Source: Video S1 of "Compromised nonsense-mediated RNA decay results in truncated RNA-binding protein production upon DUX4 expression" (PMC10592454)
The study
The authors use a cell model of facioscapulohumeral muscular dystrophy (FSHD), a muscle disease caused by misexpression of the transcription factor DUX4, to study RNA quality control and translation after DUX4 is switched on.

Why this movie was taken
It characterises the inducible cell line and helps choose time points for later sequencing. The cells are MB135-iDUX4/ZSCAN4-mCherry immortalized human myoblasts, treated with doxycycline at time 0 to induce DUX4. They carry a DUX4-responsive ZSCAN4-mCherry fluorescent reporter (shown red-orange). The frames also have a faint green tint; the paper does not say what, if anything, green reports. Single panel, IncuCyte S3 live imaging, one image every 15 min from 0 to 28 h; clock printed at lower right (day, h:min). Scale bar 300 µm; field 1.70 x 1.27 mm. No uninduced control is shown in this file.

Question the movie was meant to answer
When and how uniformly does the reporter signal change across the cells after doxycycline, and how do the cells look over the 28 h?

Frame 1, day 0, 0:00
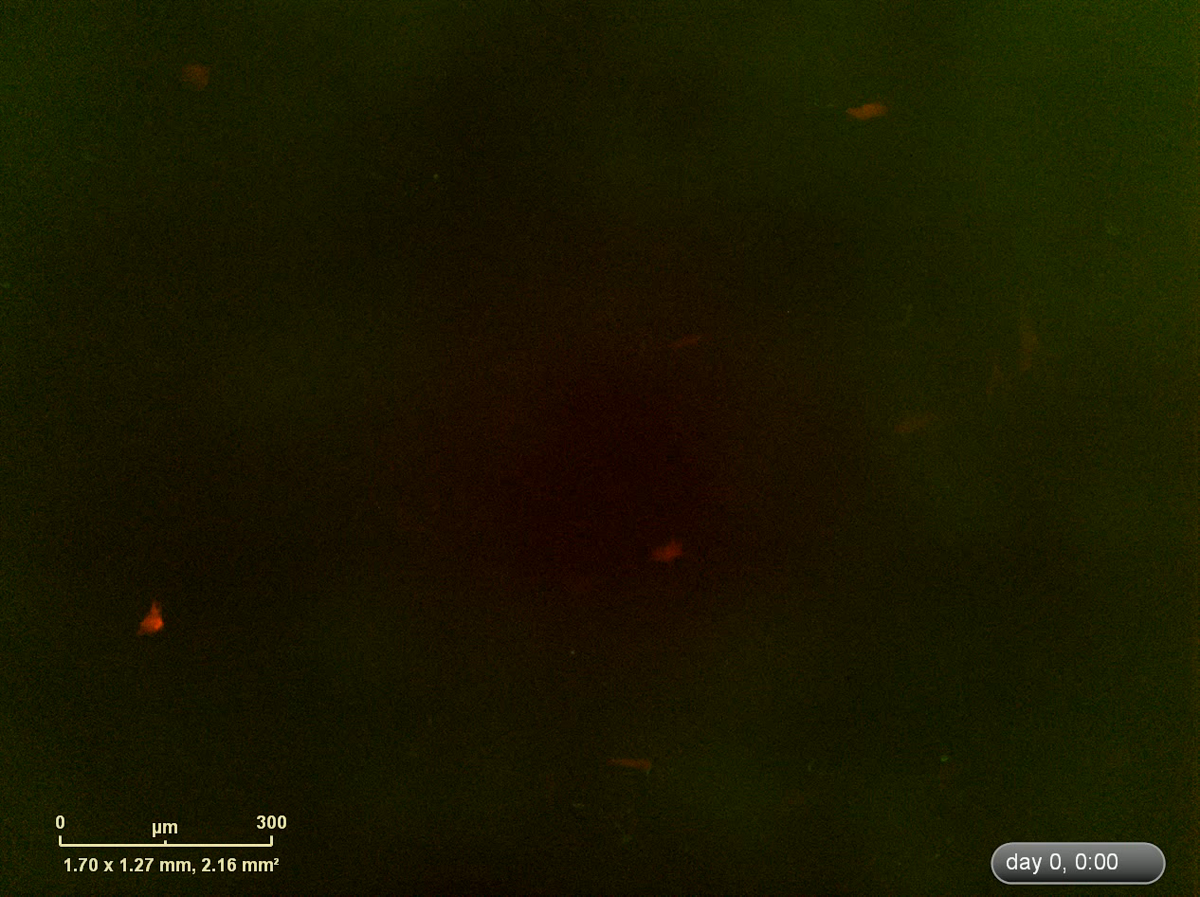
These human myoblasts carry a two-step genetic relay. Doxycycline activates a transactivator that switches on the DUX4 transgene; DUX4 protein then enters the nucleus, binds the ZSCAN4 promoter and drives mCherry. DUX4 normally acts briefly in the early embryo, where it helps activate the embryonic genome, and is silenced in most adult tissues. In FSHD muscle that silencing fails, and in other work DUX4 disturbs RNA quality control and kills muscle cells. The movie asks how soon, and how synchronously, the population reaches an active DUX4 program.

At time 0 the relay is essentially off. Only about eight cells in the field show mCherry, most of them faintly, with one brighter, compact cell. The other myoblasts cannot be seen, because only fluorescence is shown, so neither their number nor their health can be judged yet. The few positive cells cannot be responding to doxycycline just added, since transcription, translation and mCherry maturation need time. They probably reflect leaky transgene expression or DUX4-independent reporter activity; because mCherry is long-lived, it may record an earlier burst. The diffuse, uneven green haze does not outline cells and is best treated as background. This sparse baseline is the reference for any induced rise.

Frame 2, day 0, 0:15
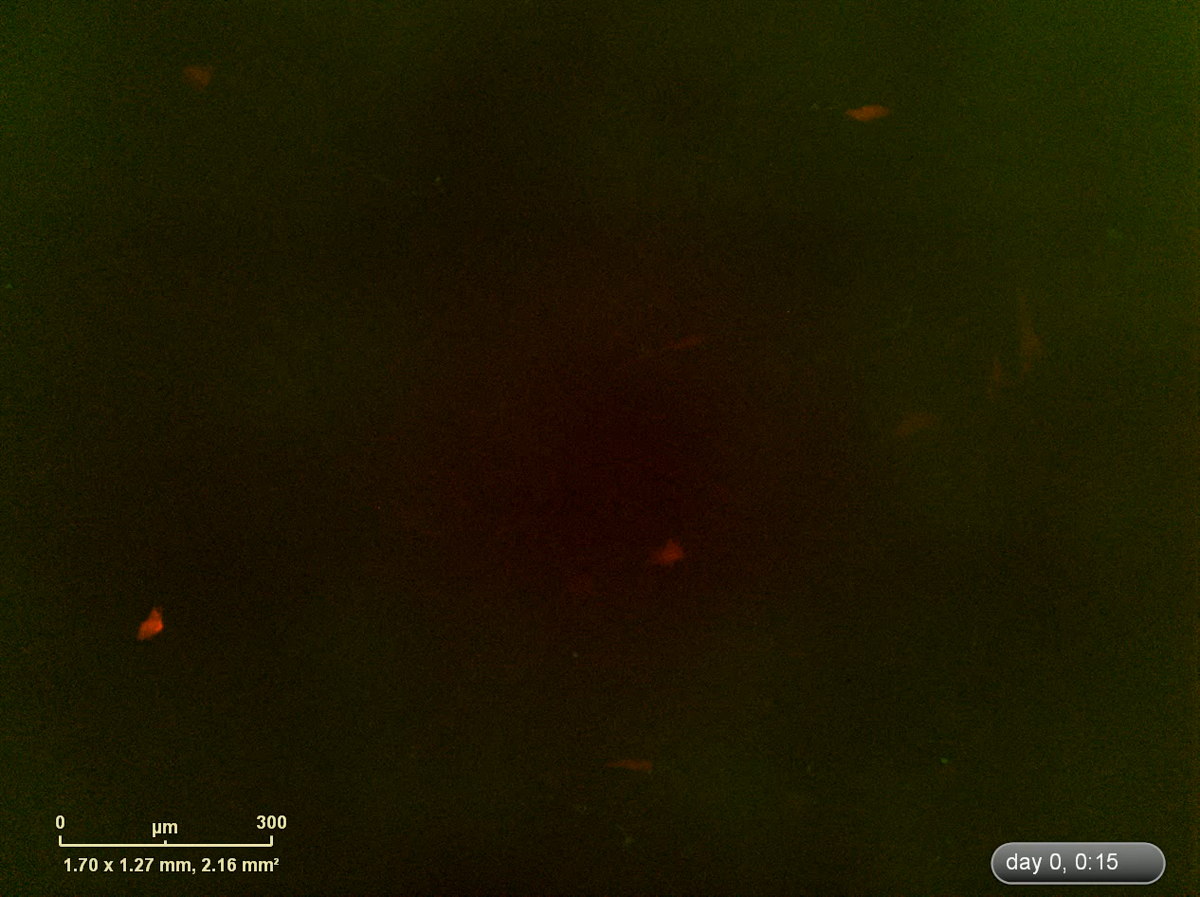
The DUX4 relay has not yet produced a visible reporter response: the same eight or nine mCherry-positive myoblasts persist at similar brightness, and no new cell has clearly appeared. Fifteen minutes is probably enough for doxycycline to enter cells and bind the transactivator, and DUX4 transcription may be starting. The reporter would miss this, because DUX4 must still be translated and reach the nucleus, and mCherry must then be transcribed, translated and matured into a fluorescent form. A dark cell therefore does not mean an unresponsive cell.

The brightest myoblast has changed outline while staying in place, with its tapered extension giving way to a more compact, oblong body. This probably reflects ordinary protrusion and retraction by the actin cytoskeleton; one cell over one interval gives no reason to call it DUX4 toxicity. The other positive cells largely keep their spindle or angular shapes, consistent with attached myoblasts.

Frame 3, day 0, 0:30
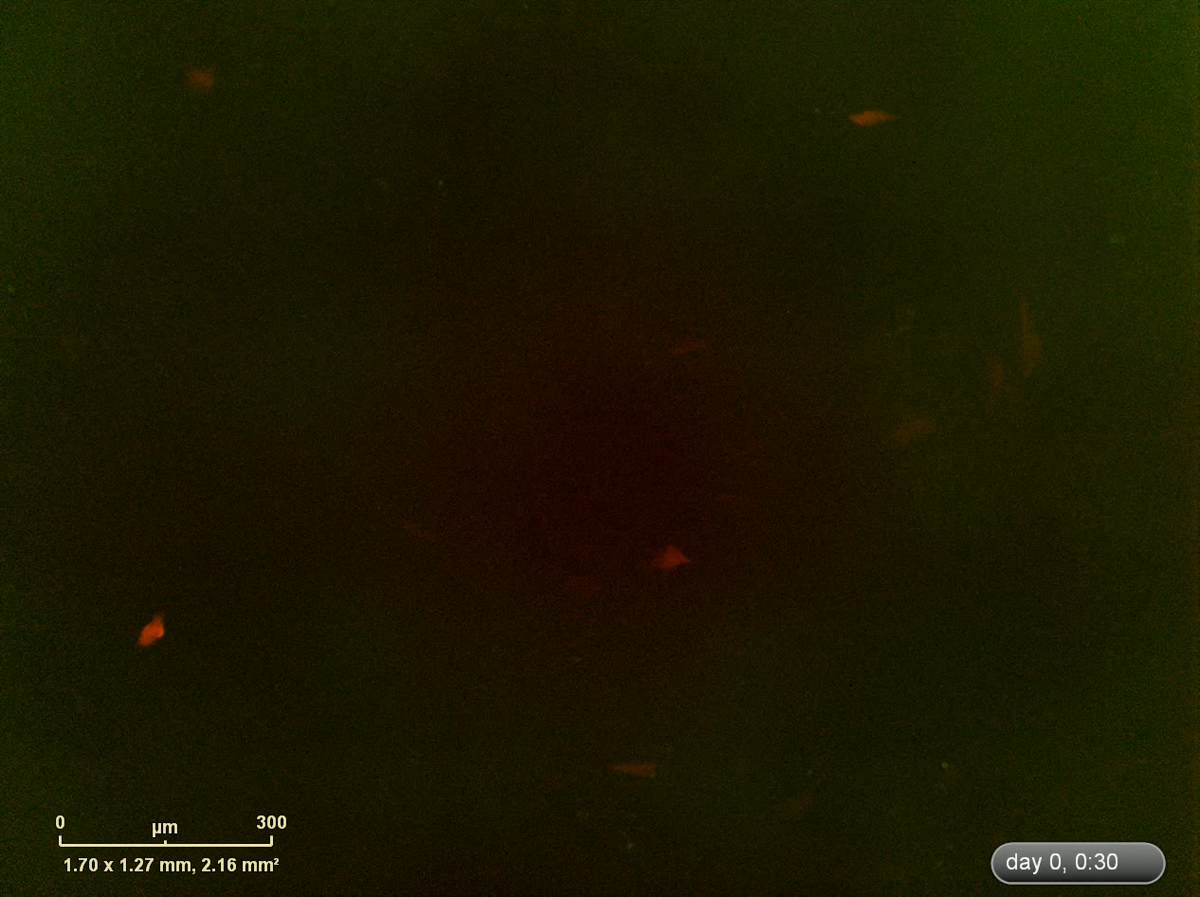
The myoblasts still show no induced reporter response 30 min after doxycycline. The same small set of mCherry-positive cells persists at about the same brightness. A few barely detectable shapes lie near the middle of the field, but at least one was already there at 0:15 and the rest are close to noise, so they do not count as new activation. They do suggest that the baseline includes some very weakly expressing cells beyond the eight or nine counted.

This silence fits the relay's built-in delay: cells are probably making the first DUX4 transcripts and perhaps some protein, but mCherry would still have to be made and mature afterwards.

The brightest myoblast stays in place and changes its outline only slightly, keeping a short tapered end. That supports ordinary edge remodelling by an attached cell, with no progressive rounding that would suggest early toxicity.

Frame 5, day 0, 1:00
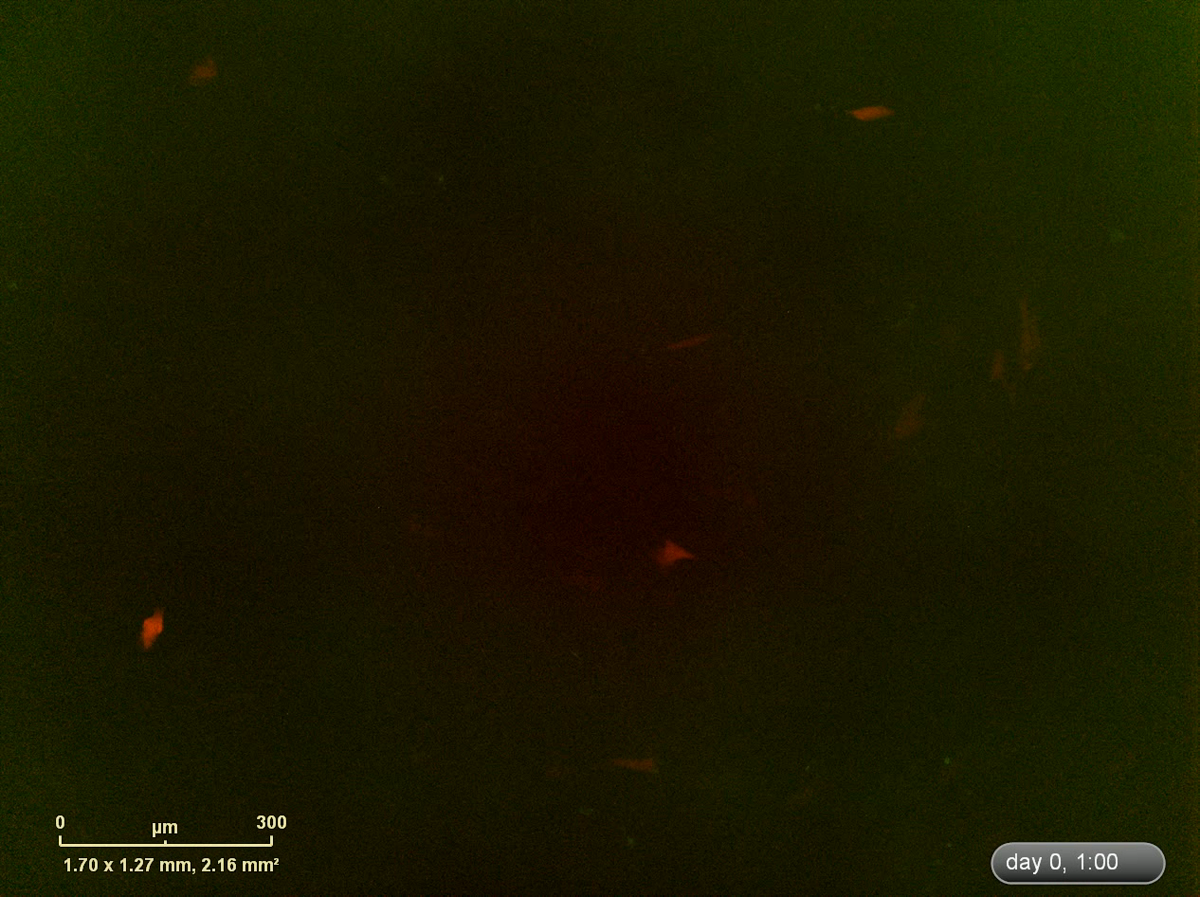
One hour after doxycycline, no new myoblast has clearly switched on mCherry, but the cells that were already positive are slowly gaining signal. All nine are slightly brighter than at 0:30, and their typical peak is about a fifth above the starting level. This is too early for the doxycycline relay: in MB135-iDUX4 myoblasts, DUX4 mRNA is first detected at 1 h and DUX4 protein at 2 h (PMC10655719). The gain more likely reflects mCherry still being made and maturing from a leaky program that began before the drug, although a small drift in focus or illumination could contribute. The few near-noise shapes do not yet count as activation.

The labelled cells are meanwhile remodelling their shape. One faint myoblast, beside the pair of elongated cells, changes from a broad, sideways form to a narrower, oblique one over the half hour. The angular cell near the centre sharpens one corner into a pointed extension, and the brightest cell lengthens slightly. These changes probably reflect actin-driven protrusion and retraction with adhesion turnover. None rounds up, so nothing here suggests early DUX4 toxicity, although the dark majority cannot be assessed.

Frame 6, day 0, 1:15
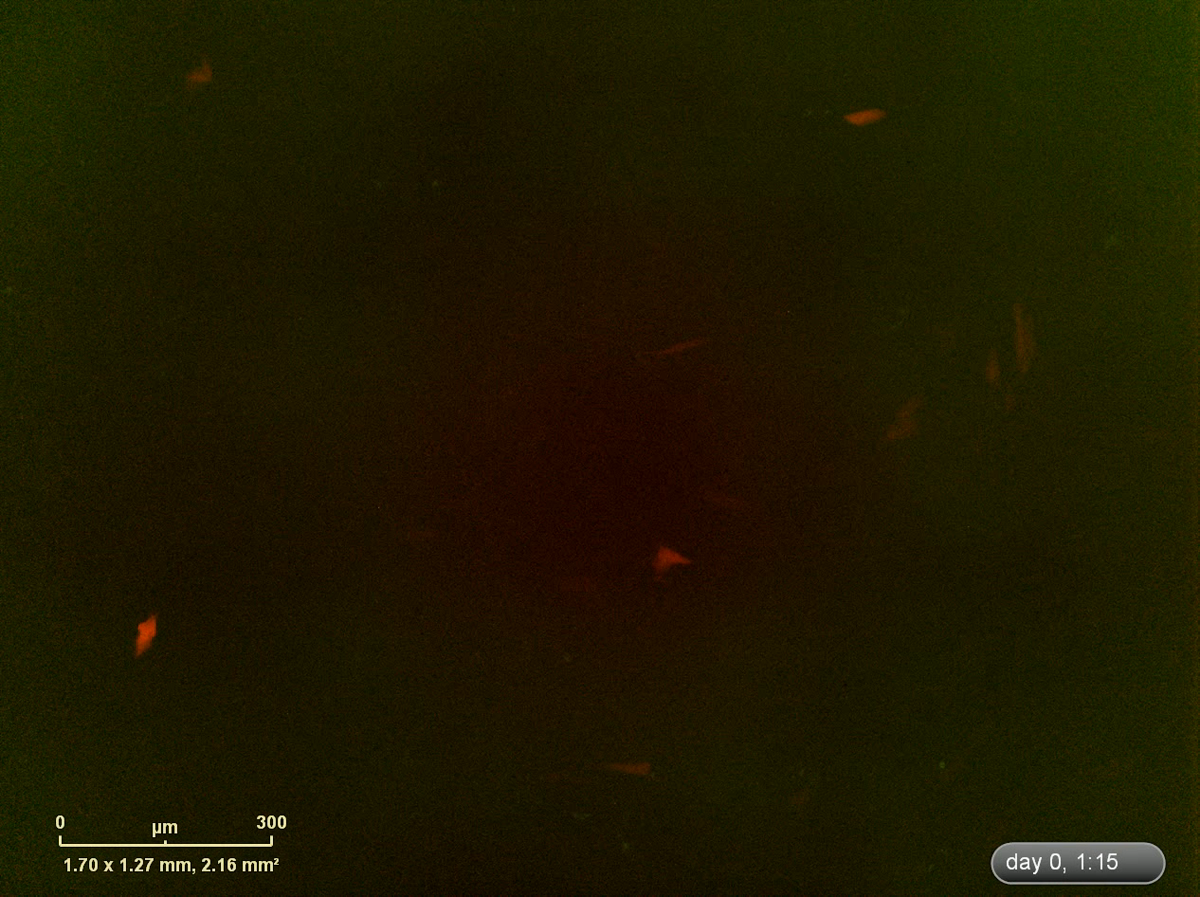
The DUX4 relay still has no unambiguous new responder at 1 h 15 min, while the already positive myoblasts keep gaining mCherry. Their typical peak is now about a third above the 0:00 level, a rise that began too early to be credited to doxycycline and probably continues from leaky expression. A very weak, slender shape near the centre is easier to see than before; it would need to persist and brighten to count as activation. The broader central glow does not outline cells, so it is not evidence of widespread low-level reporter expression. Other cells may already be making DUX4 transcripts, which would not be visible yet.

The positive myoblasts keep adjusting their edges. The brightest one becomes slightly longer and more tapered, and the faint cell beside the elongated pair has a more lobed outline. Both changes fit continued actin and adhesion remodelling. All the labelled cells shift slightly in the same direction, which is more likely registration than migration. None rounds up or breaks apart.

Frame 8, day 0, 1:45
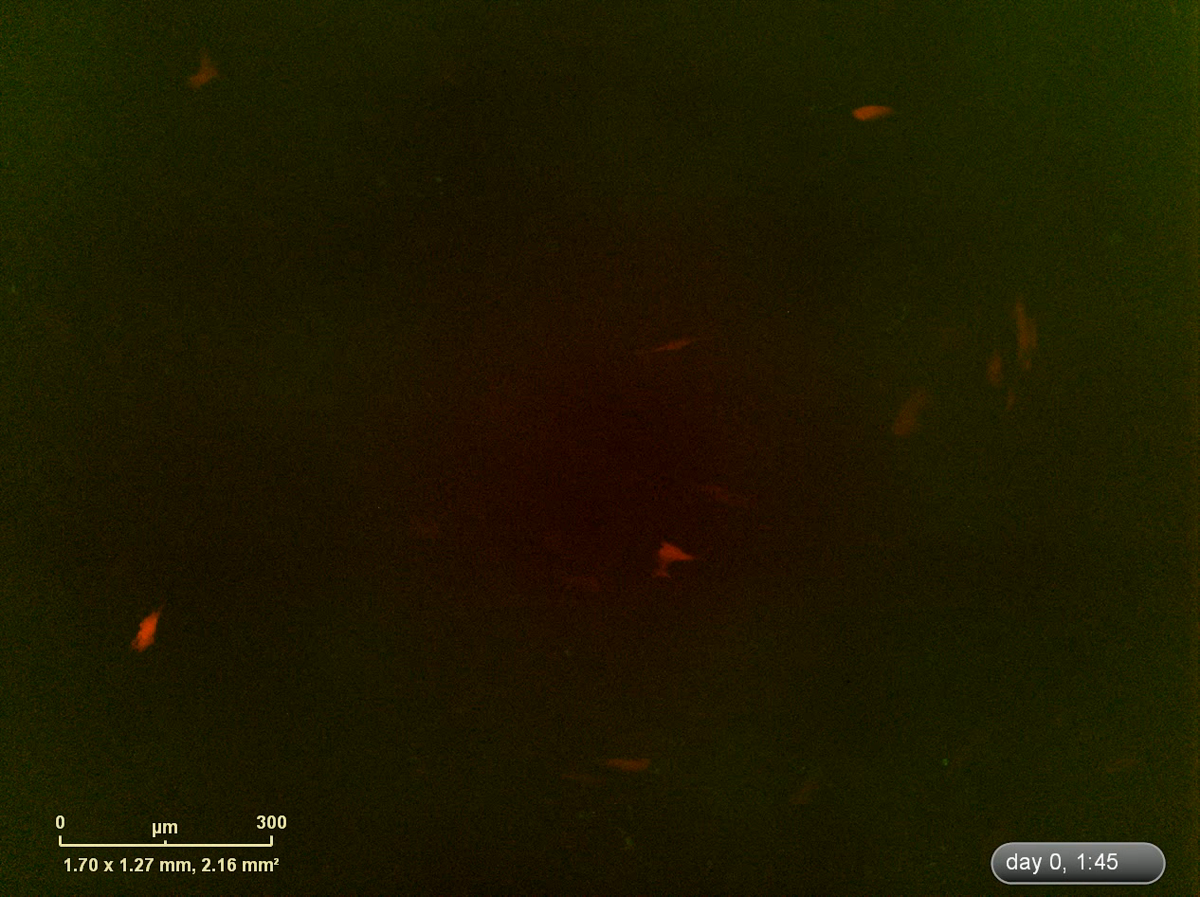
The first faint hints of new reporter expression appear at 1 h 45 min, at the very edge of detection. The slender cell near the centre persists and brightens, and a weak elongated cell near the lower field edge, indistinguishable from background at 1:00, now stands out. Several equally weak shapes recur in place. They may be the earliest responders or weak baseline expressers that are accumulating mCherry; one that was dark at the start favours a response, but continued brightening is needed to be sure. A first mCherry signal by now would require DUX4 to have been made quickly.

The originally positive myoblasts are all a little brighter than at 1:15, their typical peak now about half above the 0:00 level, so their mCherry is still building up. They also continue to reshape. The brightest cell draws out a thin, pointed tip, the angular cell extends a small foot from its lower corner, and the broad cell beside the elongated pair loses its lobes. Actin-driven protrusion and retraction probably explain this, and none of them rounds up.

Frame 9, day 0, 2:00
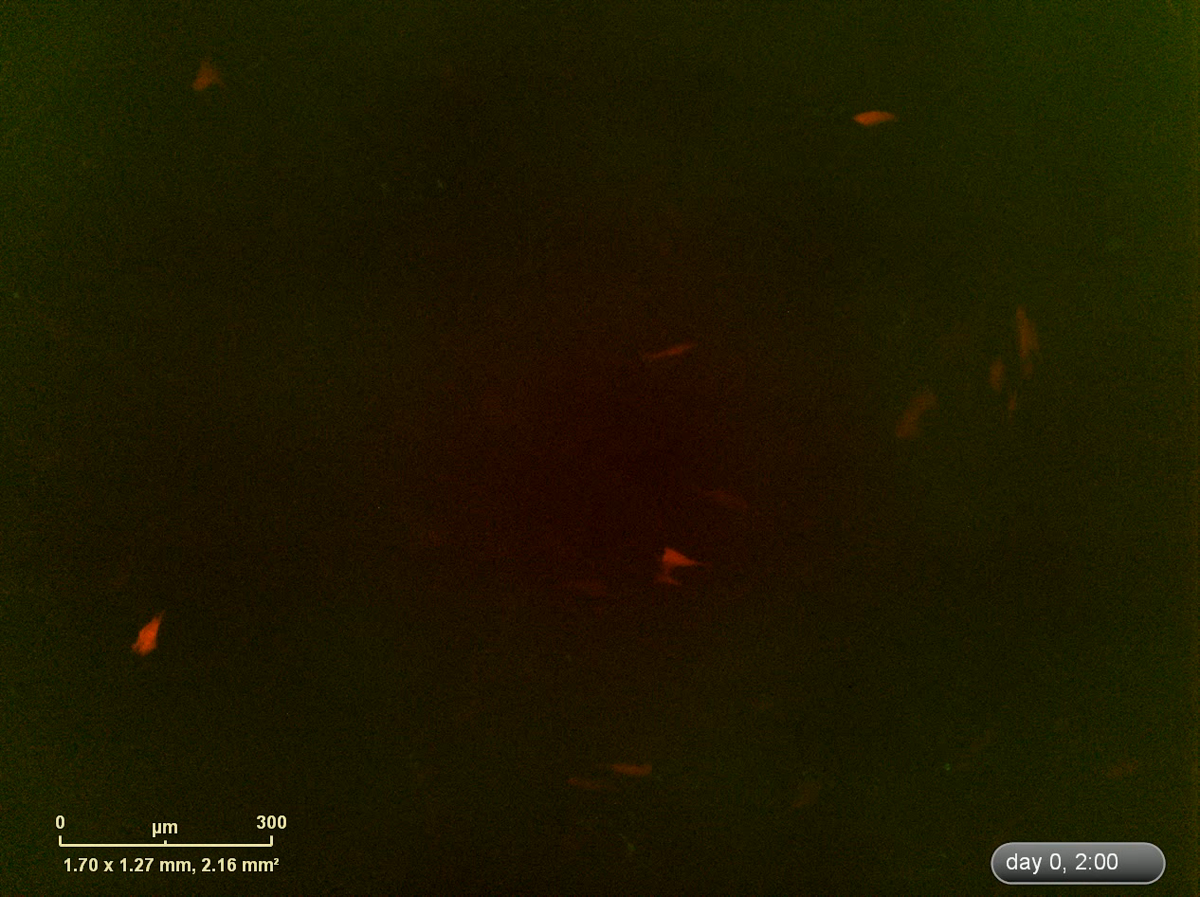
The DUX4 relay is probably beginning to report in a few myoblasts two hours after doxycycline, although most of the population is still dark. Two dim cells near the lower edge brighten clearly within 15 min, one of them dark an hour earlier, which favours first responses over stable weak baseline expression. The slender cell near the centre holds its earlier gain, and the weak cell left of it changes little. In MB135-iDUX4 myoblasts, DUX4 protein and ZSCAN4 mRNA are first detected at 2 h (PMC10655719), so mCherry this early could come only from the fastest cells, or from leaky expressers that were already ahead. The originally positive myoblasts keep brightening too, their typical peak now about 1.6 times that at 0:00.

The angular myoblast near the centre keeps its pointed extension, while its small lower foot now joins the body through a thinner, dimmer neck. The foot may be stretching or detaching, or it may belong to an overlapping neighbour. The brightest cell broadens slightly but keeps its tapered tip. Ordinary actin and adhesion remodelling probably explains these changes, and no labelled cell rounds up.

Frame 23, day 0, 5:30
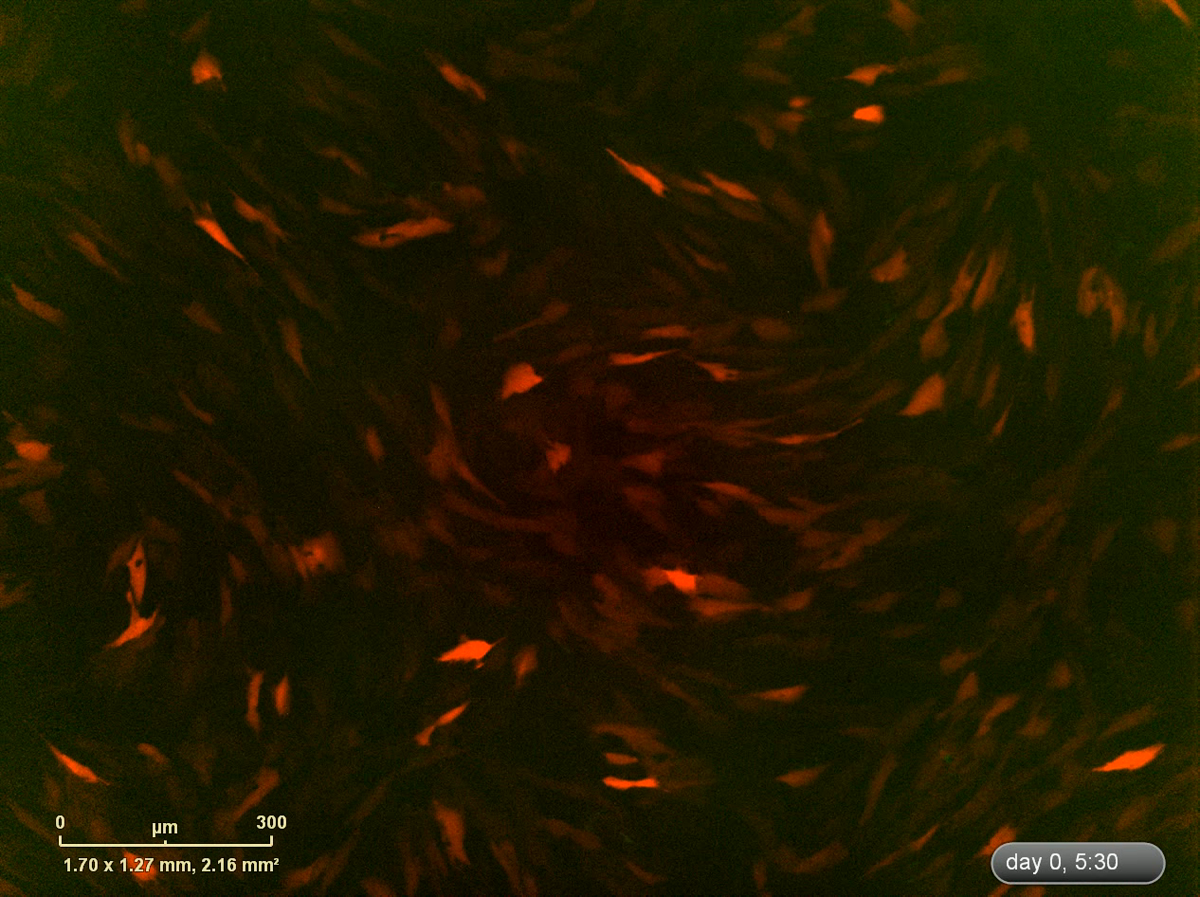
The DUX4 relay has now switched on across much of the myoblast population. The few faint cells seen at 2:00 are followed by more at 2:30, many are clear by 3:15, and by 4:15 mCherry-positive cells occupy most of the field. From then to 5:30, mainly their brightness grows. The roughly 2–3 h lag fits the time needed to make DUX4, activate the ZSCAN4 promoter and mature mCherry.

Onset is fairly synchronous, but output is uneven: a few intense cells lie among many dim ones. Differences in transgene expression, DUX4 level or chromatin state could explain this. The originally positive cells brighten faster than before, so they probably respond as well.

The reporter now reveals a dense layer of spindle-shaped myoblasts aligned in swirls. Rounding is rare and reversible. Near the lower edge, a dim cell rounds by 3:00, is two touching bodies at 3:30 and flattens by 4:00, so it probably divides while switching on mCherry. At the left edge, a spindle contracts into a compact body at 3:45 and is elongated again by 5:00. Neither is lost, so rounding alone does not signal toxicity here.

